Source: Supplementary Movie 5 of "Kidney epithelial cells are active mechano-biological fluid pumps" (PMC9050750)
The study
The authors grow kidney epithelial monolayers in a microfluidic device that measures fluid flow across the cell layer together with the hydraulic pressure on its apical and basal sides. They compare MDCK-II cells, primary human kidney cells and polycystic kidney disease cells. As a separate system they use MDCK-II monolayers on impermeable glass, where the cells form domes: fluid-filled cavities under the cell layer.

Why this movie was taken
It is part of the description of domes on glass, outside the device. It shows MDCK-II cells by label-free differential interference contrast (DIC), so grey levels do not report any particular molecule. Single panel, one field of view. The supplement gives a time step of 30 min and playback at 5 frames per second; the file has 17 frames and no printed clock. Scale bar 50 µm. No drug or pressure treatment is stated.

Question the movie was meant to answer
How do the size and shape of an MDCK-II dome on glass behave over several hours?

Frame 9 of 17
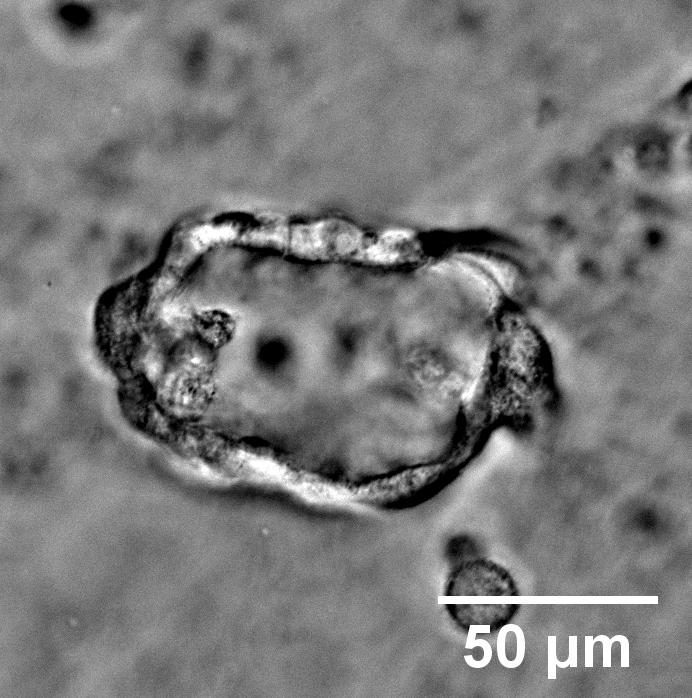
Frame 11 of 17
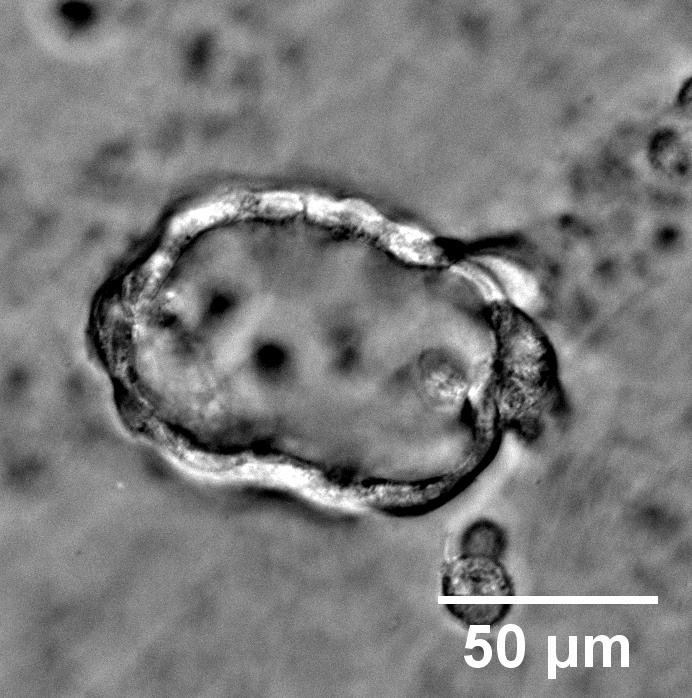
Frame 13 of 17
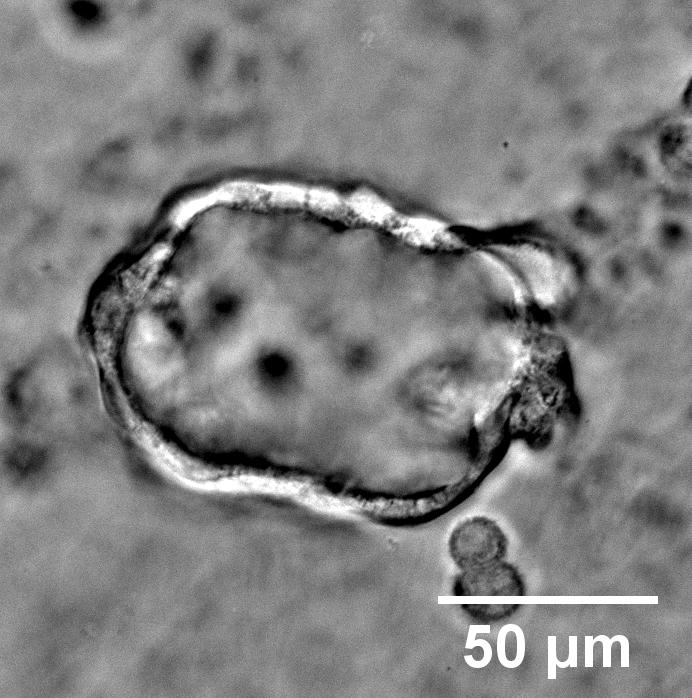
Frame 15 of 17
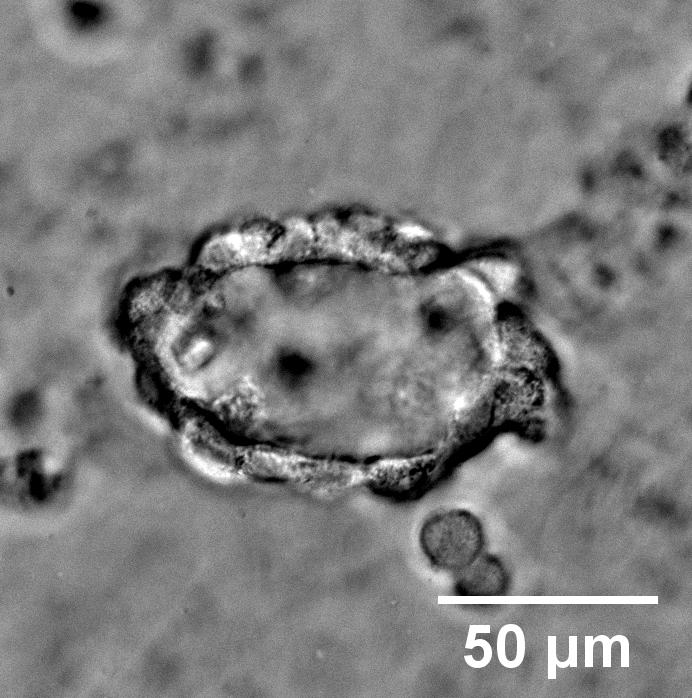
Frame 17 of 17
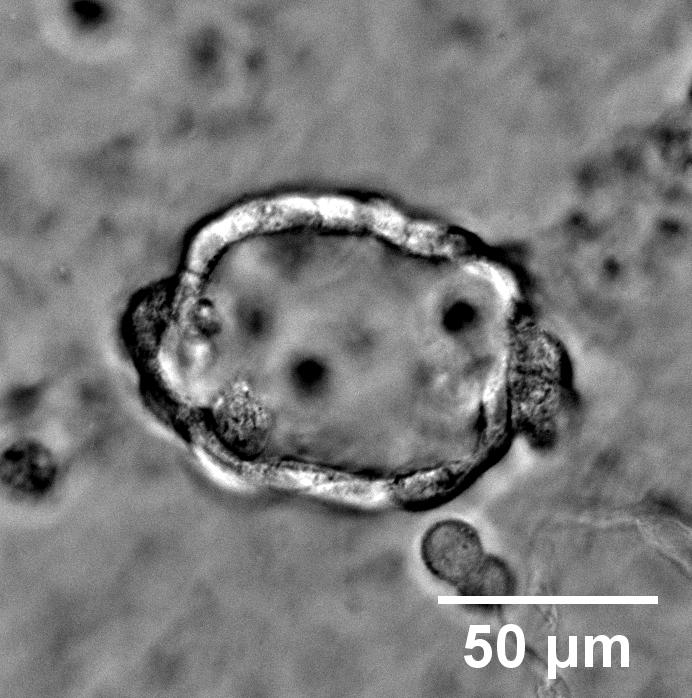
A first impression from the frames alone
One wall corner balloons just before the third fluid loss, a candidate release site. Seen: by frame 13 a clear bulge sits outside a thin inner wall. At frame 14 the kink straightens, the inner wall fades almost completely and the cavity outline takes over the bulge region. At frame 15 the cavity has shrunk by over 40%, the inner wall is visible again and the bulge is much smaller. Inference: one wall segment may yield like an aneurysm and then leak and reseal, so release would be local rather than spread over all junctions. Frame 3 shows no comparable ballooning before the first loss, so losses may occur by more than one route. No breach is visible, and the fading wall could be a cell moving out of the optical plane.

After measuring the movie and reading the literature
Corner bulge does not mark a leak
In one fluid-filled kidney-cell dome a corner of the wall bulges before the third of three sudden shrinkages, but the bulge had already appeared with the second shrinkage about two and a half hours earlier and nothing in the movie shows where the fluid leaves.

What cannot be tested here comes first. There is no cavity tracer and no z-stack, and each of the three fluid losses falls inside one 30-minute gap. The place where fluid leaves is unknown for 3 of 3 losses.

A dome of kidney cells on glass fills by pumping and empties abruptly three times: its cross-section falls by 60%, 26% and 42% (frames 3-4, 8-9, 14-15). The first reader saw one corner balloon before the third loss and proposed a local release site.

The bulge is real. A smooth bright pocket lies outside a thin arc at the corner, the kink straightens at frame 14, and at frame 15 cavity and pocket are smaller. Steady far-field contrast argues against a focus or display jump.

Its timing weakens the proposed role. The pocket separates at frame 9, directly after the second loss, and is present in 7 of 7 frames to frame 15. Traced area is 48, 74, 96, 145, 137, 147, 52 µm², flat over the three frames before the loss; a weaker threshold measure rises 37% in the last step. A clear bulge precedes 1 of 3 losses. The inner line does not vanish at frame 14: it is present on 7 of 7 profiles, about a third shallower.

Some measurements go against a passive bulge. My first radial test mixed contours and is withdrawn. With matched contours at 24 angles, the inner arc retracts normally at the corner, but the bulge's outer edge retracts furthest of all (19.6 µm, others at most 12.2). It also grew threefold while the cavity grew about 40%, and it is absent at frame 17 at a cavity size where frame 10 had it. So this corner behaves differently from most of the wall. That is compatible with a compliant corner emptying with the cavity and does not locate a leak.

In the one other dome movie, a stable dome, a smaller lens outside a dark line reaches 78 µm² with no loss. Such a contour alone does not predict loss.

I read the bulge as a stretched corner cell or fold seen obliquely (inferred, about 60%); a blister in the wall (20%) and a local leak (12%) remain open. The source names the dome unstable and fluctuating but, in the parts I could read, reports no bulge; its dome supplement was unavailable. Dome fluctuation and cell stretching are in print. What is new is one corner in one dome: low interest.

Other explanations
(1) Local yielding with leak and reseal (first reader). For: largest outer-edge retraction at loss 3 (1st of 24 angles in µm), threefold growth, threshold area up 37% f13-14. Against: a clear bulge precedes 1 of 3 losses; it was present 2.5 h before loss 3; traced area flat over f12-14; no breach or jet seen; a similar smaller lens in Movie 6 without loss. The larger retraction can be just the bulge emptying with the cavity, so it does not locate a leak. About 12%.
(2) Fluid blister or vacuole within the wall, separate from the cavity. For: smooth, two contours, gone at f16-17 although the cavity refills. Against: it shrinks together with the cavity at f15. Needs z-stacks. About 20%.
(3) Focus jump or display scaling. Against: steady far-field contrast, saturation and drift. About 5%. A small height change of the corner itself is not excluded and is part of the best reading.

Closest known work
Nearest opened: PMC10690596 (passages read), MDCK domes by AFM: untreated domes swell and shrink slowly, cells stretch during doming, stiffness depends on stretching. Same: fluctuation and stretched dome cells. Differs: no local wall bulge before a loss in the passages read.
PMC10329037 (passages read): spontaneous volume fluctuations of engineered MDCK domes; weak rise of stress with strain. Differs: no release site in the passages read.
PMC10903447 (passages read): review of lumen pressure; its description does not include rupture physics.
PMC12238380 (passages read): lumen fusion, not spontaneous dome loss.
PMC6520229 (Latorre 2018): not in the open collection, so not checked.
Left as new: one corner in one dome that forms a double contour after a partial loss and grows threefold on refill.

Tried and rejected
Focus or display jump at f14: not supported. Complete loss of the inner wall at f14: rejected, dark line on 7 of 7 profiles though about a third shallower. First radial test: withdrawn, it mixed contours; the matched test gives an ordinary inner arc but the largest outer-edge retraction at the corner. Growth burst at f12-14: not in the trace, weakly present in the threshold version. Cavity area was automatic for Movie 6 only. The ten searches returned no paper linking a local wall bulge to dome fluid loss, but many hits were unrelated, so this is weak evidence of absence.

